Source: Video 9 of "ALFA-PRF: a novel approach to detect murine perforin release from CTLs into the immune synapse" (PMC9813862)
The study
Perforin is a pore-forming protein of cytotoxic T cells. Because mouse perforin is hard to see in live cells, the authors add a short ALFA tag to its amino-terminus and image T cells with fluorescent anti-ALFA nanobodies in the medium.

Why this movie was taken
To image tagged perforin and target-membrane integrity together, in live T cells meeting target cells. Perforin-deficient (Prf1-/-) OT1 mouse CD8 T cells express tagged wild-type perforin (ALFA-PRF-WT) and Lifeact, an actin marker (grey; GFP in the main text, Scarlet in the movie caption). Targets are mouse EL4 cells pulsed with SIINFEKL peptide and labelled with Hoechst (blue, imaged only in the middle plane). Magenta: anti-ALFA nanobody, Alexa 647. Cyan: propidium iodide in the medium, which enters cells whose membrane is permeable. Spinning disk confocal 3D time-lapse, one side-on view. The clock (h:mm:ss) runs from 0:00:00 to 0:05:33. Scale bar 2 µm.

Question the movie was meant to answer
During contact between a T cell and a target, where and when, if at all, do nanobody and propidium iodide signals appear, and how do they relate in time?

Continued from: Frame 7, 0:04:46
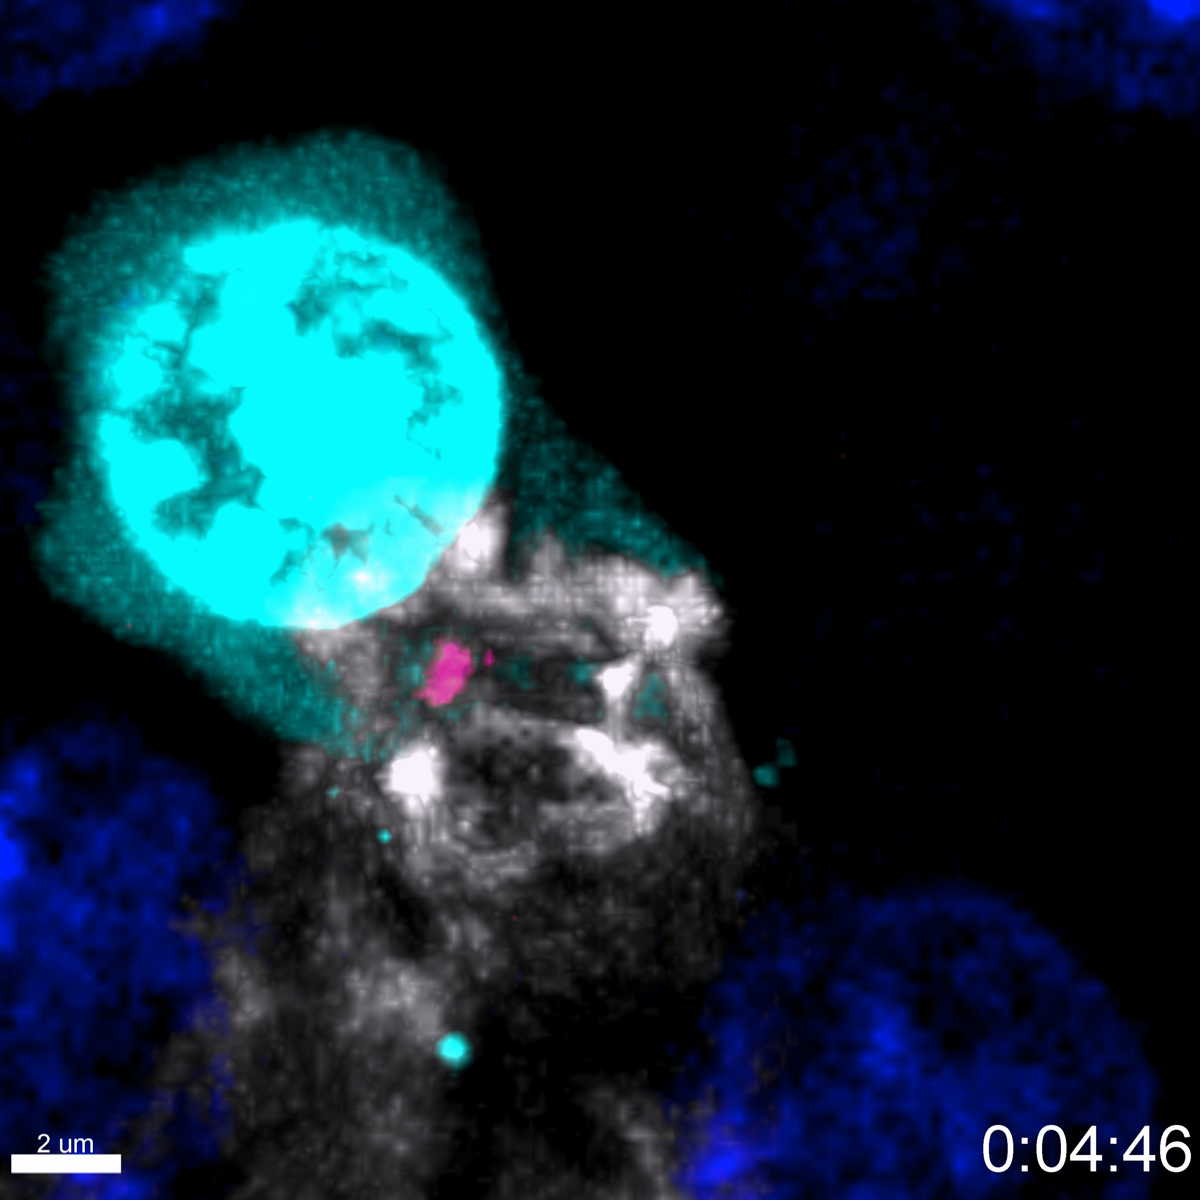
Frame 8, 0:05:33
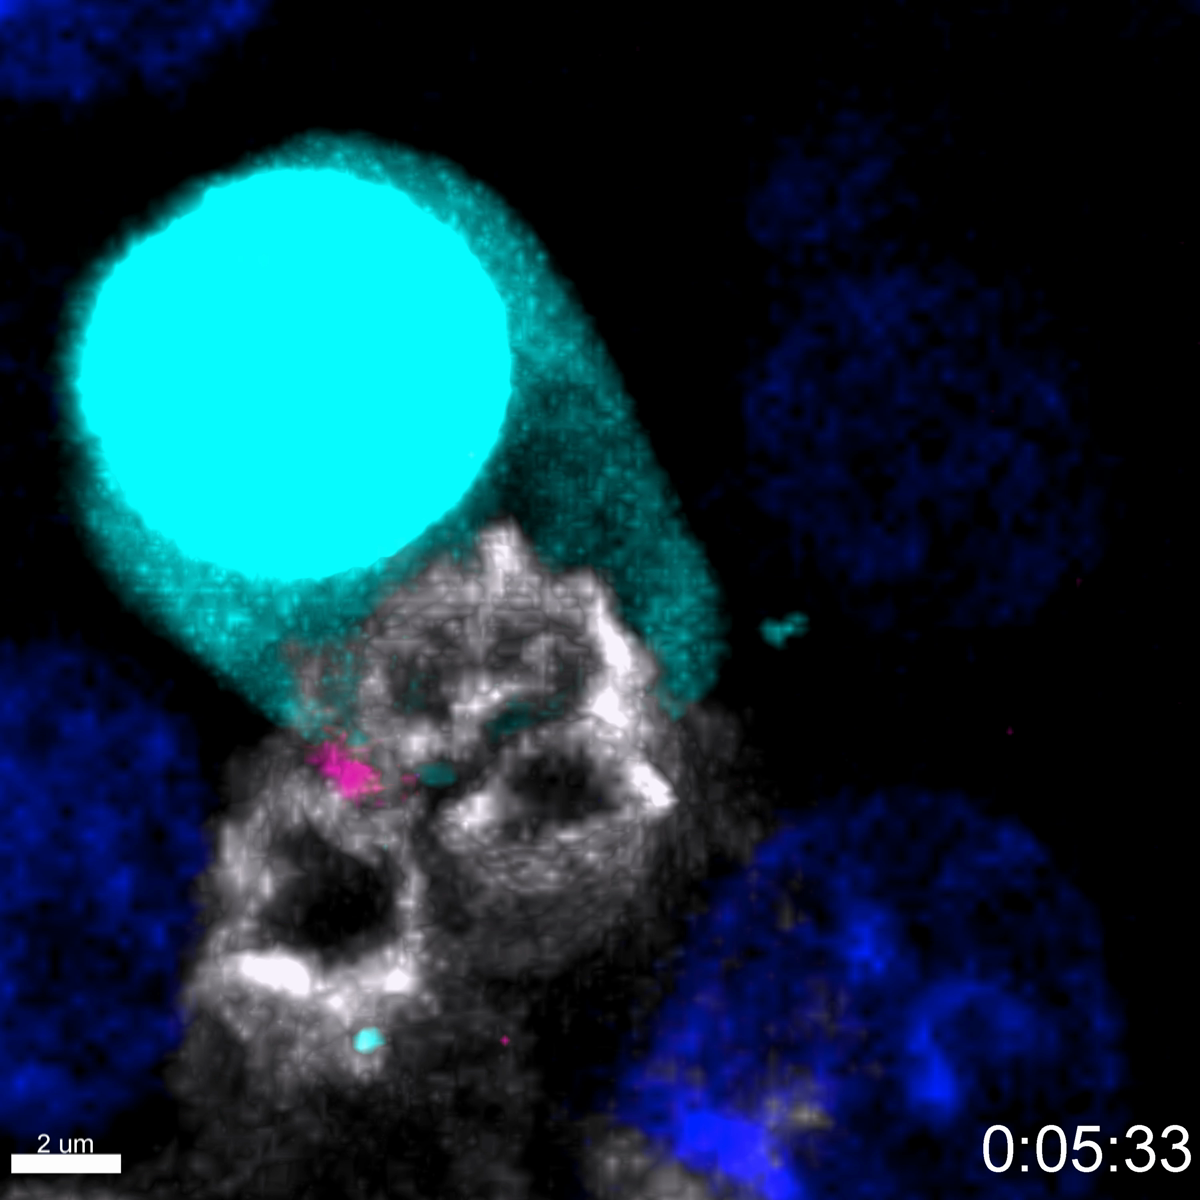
The breached target keeps taking up dye while the T cell stays attached and intact. Propidium iodide now fills the target's nucleus uniformly and has strengthened in its cytoplasm, as expected if the leak persists, although dye already inside could still be spreading and binding. The nucleus looks only about 4% wider, perhaps swelling, but signal saturation could explain that. It has also shifted about 1 µm from the T cell's actin front, which appears to indent the target's body.

The nanobody cluster has grown by only about a fifth, so most of this perforin was already exposed while the nucleus was still filling, with no sign of a second large release. It has moved about 2.5 µm to the edge of the target's body, probably carried on one partner's membrane or by the reshaping contact. Lifeact has reorganised into a mesh over the front, replacing the hollow that held the cluster, while the hollow behind it persists. In other cytotoxic T cells, actin recovers across the synapse after secretion (PMC4448150); this mesh might reflect that. A new rimmed hollow has appeared beside the T cell, facing the large neighbouring target, where dim Lifeact lay at 0:04:46. It may belong to this T cell or to another.

The T cell and neighbouring targets still exclude propidium iodide, so killing remains selective. Exposure and permeabilisation share one 48-second window, and their order stays unresolved.

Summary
Recognition of SIINFEKL should make the T cell focus actin and lytic granules on a target, where released perforin opens pores. From 0:00:00 to 0:02:23 the T cell ruffled, advanced, briefly paused and reshaped, with no sign of secretion or target damage. By 0:03:11 a Lifeact rim surrounded an actin-poor hollow at its front, and by 0:03:58 that hollow had lengthened beside the central target, consistent with a forming synapse. Tiny nanobody specks lay inside it, but were no stronger than background specks outside the cell. At 0:04:46 a clear nanobody cluster marked exposed perforin in the hollow, and one target, probably the central one, had lost membrane integrity: propidium iodide filled most of its nucleus and, more weakly, its cytoplasm. By 0:05:33 dye had filled the nucleus uniformly, the cluster had shifted to the target's edge, and an actin mesh had replaced the front hollow. The T cell and neighbouring targets showed no dye filling. Any later clock times repeat the 0:05:33 image, so they do not show that this state lasted.

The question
The movie answers it partly. Where is fairly clear: at 0:04:46 the nanobody cluster lies at the T cell–target contact, and propidium iodide fills the target being contacted. When is bounded: both strong signals are absent at 0:03:58 and present at 0:04:46. Their order within those 48 seconds is unresolved. The authors' caption places nanobody detection just before dye influx, but no frame here shows a clear cluster without dye. The specks at 0:03:11 and 0:03:58 cannot decide it. At 0:04:46 the cluster had already reached about 80% of its later area while the nucleus was still filling, which fits early exposure but does not show which signal began first. The place and timing support perforin-mediated permeabilisation, but one event cannot prove it; that needs matched non-lytic perforin or perforin-deficient controls with the dye, and faster imaging for the order.

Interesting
The T cell's actin front appears to indent the permeabilised target, and propidium iodide-positive pockets appear within the Lifeact mesh (0:04:46, 0:05:33). Target protrusions may interlock with the T cell or be nibbled off. The indentation is likely; the pockets could reflect overlap in the 3D projection. Membrane labels on both cells and cross-sections would tell.

The nanobody cluster stays compact while shifting about 2.5 µm in 48 seconds. Exposed perforin may be held in a patch or particle and carried by the reshaping contact. The displacement is clear, its carrier unknown, and a second release replacing the first cannot be excluded. Faster imaging with membrane labels would test this.

At 0:05:33 a new actin-rimmed hollow faces the neighbouring large target. It might be a second synapse, a membrane cup, or part of another Lifeact-positive cell, since faint Lifeact lay near there from 0:01:35 and had strengthened by 0:04:46. My confidence is low. Longer imaging with granule, centrosome and T cell membrane markers would distinguish these.

